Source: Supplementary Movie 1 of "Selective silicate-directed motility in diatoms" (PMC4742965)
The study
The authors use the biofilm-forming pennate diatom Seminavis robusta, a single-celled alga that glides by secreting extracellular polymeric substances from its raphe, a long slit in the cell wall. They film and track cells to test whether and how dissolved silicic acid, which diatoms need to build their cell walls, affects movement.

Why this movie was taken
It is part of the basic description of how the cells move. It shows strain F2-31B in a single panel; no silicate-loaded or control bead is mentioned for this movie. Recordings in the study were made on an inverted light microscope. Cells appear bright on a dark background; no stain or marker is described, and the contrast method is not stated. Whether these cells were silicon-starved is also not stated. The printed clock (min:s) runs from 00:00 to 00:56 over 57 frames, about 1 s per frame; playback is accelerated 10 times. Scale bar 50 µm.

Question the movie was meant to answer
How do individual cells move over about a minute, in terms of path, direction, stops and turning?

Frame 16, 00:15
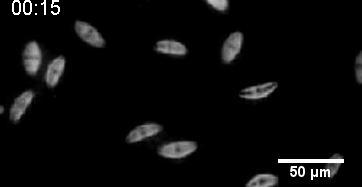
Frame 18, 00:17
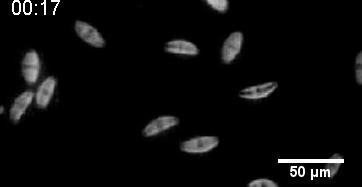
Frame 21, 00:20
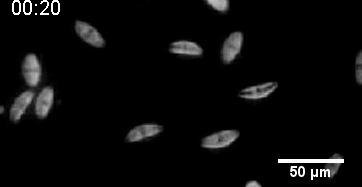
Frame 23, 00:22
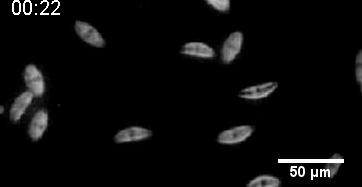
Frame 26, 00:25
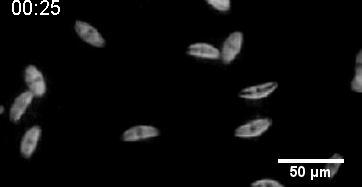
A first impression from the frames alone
A burst of five reversals leaves the cell on a new heading, so rapid switching may work as a steering manoeuvre. Seen: the cell arrives on a path sloping about 25° from horizontal, flips direction five times within about 14 s over a stretch of roughly 20 µm, and leaves on a nearly horizontal path. Its long axis drifts from about 25-30° tilted to near level during the bout. My notes called the axis nearly unchanged at each flip, which missed this cumulative turn of about 20°. The outgoing run then lasts over 20 s without reversal. Inference: each stall or sign change in raphe traction may let the cell turn slightly about a local adhesion, so a cluster of switches could reorient a rigid cell that steers poorly while running. This would be a run, shuffle, run strategy rather than simple back-tracking. Alternative: slow turning continues regardless of reversals and simply accumulates over the same time.

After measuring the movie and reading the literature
Diatom's turn happens on a curved glide
One gliding diatom reverses five times and leaves pointing about 17 degrees differently, but most of that turn is seen within a single leg between reversals, and in two other movies stretches with three or more reversals turned cells no more than stretches with none, a test too coarse to exclude a few degrees per reversal.

Seminavis robusta is a rigid, gliding diatom that can lead with either end. Could a burst of reversals be a way to steer?

What could not be settled comes first. The decisive comparison in other movies lacks the power to detect a turn of the size seen here: about 3.5° per reversal added artificially is lost in the spread, and only about 10° per reversal stands out. Raphe contact was not imaged, so any mechanism is inference.

The event itself is real, in one cell. It reverses at frames 16, 18, 22, 24 and 28, and its axis goes from about 24-26° to 7-8°. Still cells are steady to 0.2-0.7°, and the path slope agrees with the axis. No near-duplicate frame falls in the bout.

The location of the turn speaks against steering by switching. One of the four between-reversal legs carries 13°, mainly at frames 20-22, while the other three give 3° or less. About 5° had accrued before the first reversal. The outgoing run also bends, and a neighbour turns 27° over 173 µm with no reversal, although at a somewhat lower rate per second.

In Supplementary Movies 2 and 3 (same strain), over 20-s stretches of matched path length, the share of tracks turning at least 18° is 404/604, 273/409, 91/145 and 26/38 for 0, 1, 2 and 3 or more reversals. Within the same track, stretches with three or more reversals turned more in only 10 of 23. Neither movie alone shows a rise.

Some measurements go the other way. If fast pivots are kept in the data, stretches with one reversal turn more than those with none (34.2 against 28.0°), though three or more give 28.7°. Rotation near reversals is about twice that in fast runs, a difference that mostly disappears against slow gliding away from neighbours. In the main movie another cell swings 82° between two reversals. So single reversals may sometimes go with pivots; growth of the turn with the number of reversals was not seen.

I therefore prefer curved gliding with reversals superimposed (about 75%). The nearest paper opened, a 2025 comparison including S. robusta, already separates Reverse, with continuous body orientation, from Pivot and Glide. A 2026 study of Craspedostauros ties curvature changes to raphe contact. The source paper presents this movie as back-and-forth movement and reports no directed orientation at reversals; its Figures 1-4 and supplement do not plot turn against reversals. What remains new is a modest null. Interest is low.

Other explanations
1. Cluster of switches as a steering manoeuvre: about 8%. For: before/after difference in 1 of 1 cells with a five-reversal bout; small effects of 3.5° per reversal are not excluded. Against: A's turn lies within one leg; flat turn against number of reversals.
2. Weaker form: a single reversal sometimes coincides with a pivot, or changes the curvature of the next leg: about 10% for this event. For: the 1-reversal excess when pivots are kept, the tail near reversals, and the cell at f7-8. The curved leg of A does follow a reversal at f18, by two frames. Against: A shows no pivot at any of its five reversals.
3. Near contact with cell B starts the bout: about 5%. B is 5.3 µm away at f13-14 and 9.5 µm at f16. One case; would not explain the turn.
4. Roll or segmentation artefact: about 1-2%. Still cells are steady and the path slope agrees.

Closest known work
Nearest: PMC11962607 (opened, passages), PNAS 2025, includes Seminavis robusta. Same: straight tracks with occasional turns and reverses; reversals are polarity switches with continuous body orientation; Pivot is a separate state; Glide includes rotation. Differs: I saw no test of turn against number of reversals in the passages read. Left as new: only this small null, with limited power.
PMC13056149 (opened, beginning and passages), Craspedostauros australis: path curvature changes with raphe contact; curvature orientation mostly conserved on reversal; one- to two-branch switches are often accompanied by reversals, which would allow rival 2. Different species.
PMC4742965 (source, opened). PMC6331598 (opened by keyword): back-and-forth movement and pseudopod turning. PMC6460271 (opened by keyword): no relevant passage.

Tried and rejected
- Rotation at reversals against fast runs only: favours steering, but compares slow with fast gliding and includes neighbours; a check reduces the difference. Kept as evidence against me.
- Excluding axis jumps >30° also removes real pivots; rerun with them kept gives a 1-reversal excess but no growth with number.
- 12-s windows, path >=30 µm: rho 0.06 (p 0.08) and 0.002 (p 0.96), windows not independent.
- Controls: the reversal finder returns the five reversals of cell A; still cells in Movies 2 and 3 give a median 0.7 and 0.6° per 12 s; synthetic turns are recovered only at about 10° per reversal.
- Limits: cells about 13 px long in Movies 2 and 3; legs under 3-4 µm missed; counts are of tracks, so one cell may give several; tracks not checked by eye; starved cells beside a bead, while starvation in Movie 1 is unstated.

